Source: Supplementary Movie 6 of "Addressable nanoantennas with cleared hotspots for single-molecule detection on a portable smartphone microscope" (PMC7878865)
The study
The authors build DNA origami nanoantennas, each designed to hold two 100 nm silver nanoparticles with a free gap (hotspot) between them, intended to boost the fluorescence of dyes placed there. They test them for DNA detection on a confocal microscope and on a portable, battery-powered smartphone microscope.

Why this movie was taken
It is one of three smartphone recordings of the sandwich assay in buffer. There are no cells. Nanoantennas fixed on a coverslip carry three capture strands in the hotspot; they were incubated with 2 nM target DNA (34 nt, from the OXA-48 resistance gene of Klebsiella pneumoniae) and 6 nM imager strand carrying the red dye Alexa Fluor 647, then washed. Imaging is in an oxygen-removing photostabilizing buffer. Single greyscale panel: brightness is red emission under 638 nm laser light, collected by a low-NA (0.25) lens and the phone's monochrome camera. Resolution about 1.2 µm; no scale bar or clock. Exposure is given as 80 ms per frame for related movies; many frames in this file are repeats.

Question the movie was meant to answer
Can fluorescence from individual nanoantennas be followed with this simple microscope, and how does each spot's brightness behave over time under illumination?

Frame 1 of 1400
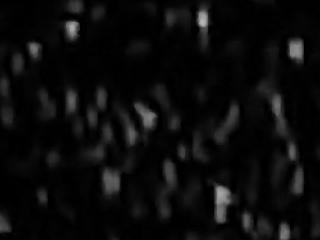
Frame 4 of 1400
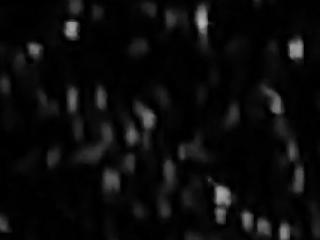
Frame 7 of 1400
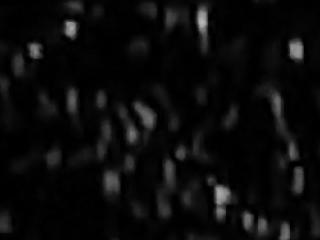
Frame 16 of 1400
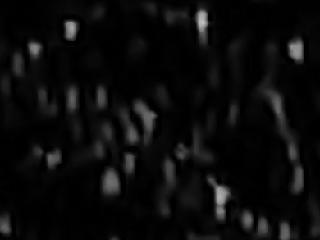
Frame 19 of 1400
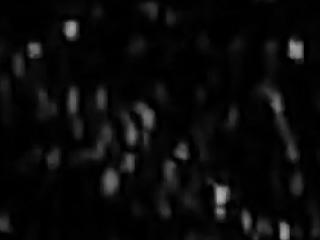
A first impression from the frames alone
Loss of active sites nearly stops after about frame 316, far from a single exponential. The notes count about 50 sites at frame 1, 30 at 55, 16 at 145 and 5 at 316. The early loss rate is fairly constant, at roughly 0.7 to 1 percent per frame. At that rate almost none of the last five should survive another 1,080 frames, yet most still emit at the end. There may be two populations (for example, dyes protected by faster emission in well-formed gaps, sites holding more dyes, or sites in weaker excitation), or conditions may change, such as oxygen being consumed so that bleaching slows. The two-population reading is inference, and the count depends on a visibility threshold.

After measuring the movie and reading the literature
A few glowing spots refuse to fade
In a phone-microscope recording of DNA-detecting antennas, most spots wink out at a fairly steady rate within about 40 seconds, but 5 of 47 keep glowing to the end, most of them slowly dimming; what they are is untested, and clumps carrying many emitters or silver glow are the likeliest reading.

The loss of spots in Movie 6 is not a single exponential: 5 of 47 sites fixed at the start still emit at the end, 3 to 5 under other thresholds. By last emission, 34 remained at frame 54, 24 at 144, 11 at 315 and 6 at 492. The loss rate was 0.003-0.006 per frame until about frame 450, then about a tenth of its early mean: 2 losses in 5,025 site-frames, about 23 expected. The break is therefore nearer 450 (36 s) than 316.

The tests that would settle the cause cannot be run on these files: electron microscopy or scattering of each persistent site, and a movie without imager strand. The cause is untested.

A slow tail recurs in 3 of 5 other movies opened. Serum Movie 8 keeps 8 of 27 and single-dye Movie 2 keeps 2 of 27; Movie 5 keeps 2 of 62 with losses continuing. Movie 7 is weak, because one of its four survivors is a long-blinking dye and the file ends early. Movie 1 keeps 0 of 39 and fits one rate.

Independent dyes in sets of one to three predict at most 0.2 survivors of 47, so more dyes per site at the paper's counts cannot explain the tail. The five are separate spots, with dark gaps between every pair. Four fade without one dominant step; one steps to a lasting floor, while (34,49) in the same field switches cleanly to zero. My preferred reading, at about even odds, is clumps or multi-particle objects with many dyes or silver emission. The silver-only control, with spots that never disappear, supports it.

Several measurements go against it. Four of five keep dimming after frame 450, unlike steady scatter. Both Movie 2 survivors drop mainly in one step, so the gradual fading does not generalise. All five start brighter than the typical bleached site, one the third brightest of 47, while control spots are called dim. In Movie 5 brighter sites last longer (rho 0.46), as protected dyes or multi-dye sites might. Survivors are clustered (P 0.012, n = 5), which leaves local illumination open.

The paper says all spots bleached within 3 minutes. The traces matched to Movie 6 stop near 50 s, so the survivors are, by inference, not plotted; the file ends at 112 s and does not contradict the statement. Multi-rate bleaching from mixed populations is known elsewhere. What is new is a modest count, useful mainly as a caution about step counts from selected sites.

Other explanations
1. One to three independent dyes per site: rejected. At Movie 6's or Movie 1's rate, 0.01-0.2 of 47 sites are expected at frame 1399; thousands of equal dyes would be needed. Large dye-loaded aggregates with mixed rates are part of the best explanation.
2. Dyes protected by faster emission in good gaps: about 20%. For: all 5 Movie 6 survivors start brighter than the bleached median (55-151 v 47) and sum 35,000-159,000 units against a bleached maximum of 25,841, though that is partly automatic for long-lived sites; in Movie 5 start brightness predicts lifetime (rho 0.46, P < 0.001); Movie 2's single-dye sample has a tail. Against: rho 0.18, P 0.23 in Movie 6; gradual fading in 4 of 5. Lifetimes and particle number were not measured.
3. Weak excitation or low enhancement: about 12%. For: Movie 6 survivors are clustered (mean pair distance 70 v 134 px, P 0.012, n = 5), and in Movie 2 lifetime correlates with y (rho -0.50). Against: survivors start bright; x, y correlations -0.13, -0.08 in Movie 6.
4. Bleaching conditions improving: about 8%. Against: Movie 1's loss rate does not fall (6 late losses, 4.6 expected), but that is another sample. Movie 6 alone cannot separate this from two classes by counts.
5. Threshold or coding artefact: rejected as cause of the tail, though coding noise distorts dim sites; the remainder of the probability is mixtures.

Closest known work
Nearest: PMC7878865 (source, opened). Same system; bleaching steps and non-disappearing silver spots in a control. Left as new: only the count that 5 of 47 assay sites in Movie 6 persist, with a loss rate that collapses near frame 450, and that the plotted traces stop before this.
- PMC6271172 (passages read): heterogeneous, bi-exponential and stretched bleaching in cell imaging, including under uneven light. Same form, different system.
- PMC12510279 (passages read): follow-up assay; nanoparticle aggregation can raise enhancement, software uses blinking to identify molecules. No bleaching kinetics in passages read.
- PMC8139969 (passages read): gold junctions luminesce with a stable baseline plus blinking; a dye-free source, but not silver dimers on origami.
- PMC10347698 (abstract in search only, not opened): single dyes in nanogaps and optical forces on metal.

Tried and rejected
- Threshold dependence: tail stays at 3-5 sites.
- Saturation, repeats among kept frames: none.
- The five as one extended object: rejected as a simple case; brightness falls to 1-18% of the dimmer site between every pair.
- Shared fast fluctuation: correlations -0.05 to 0.21, uninformative with coding noise.
- Larger image size: 105-222 px v 116-247 px for bleachers, no difference.
- Pooled step/start ratio 0.37 v 0.72, P = 4e-6: not relied on, since survivors by definition do not fall to zero.
- Unopened: Movies 3, 4, 9, 10.

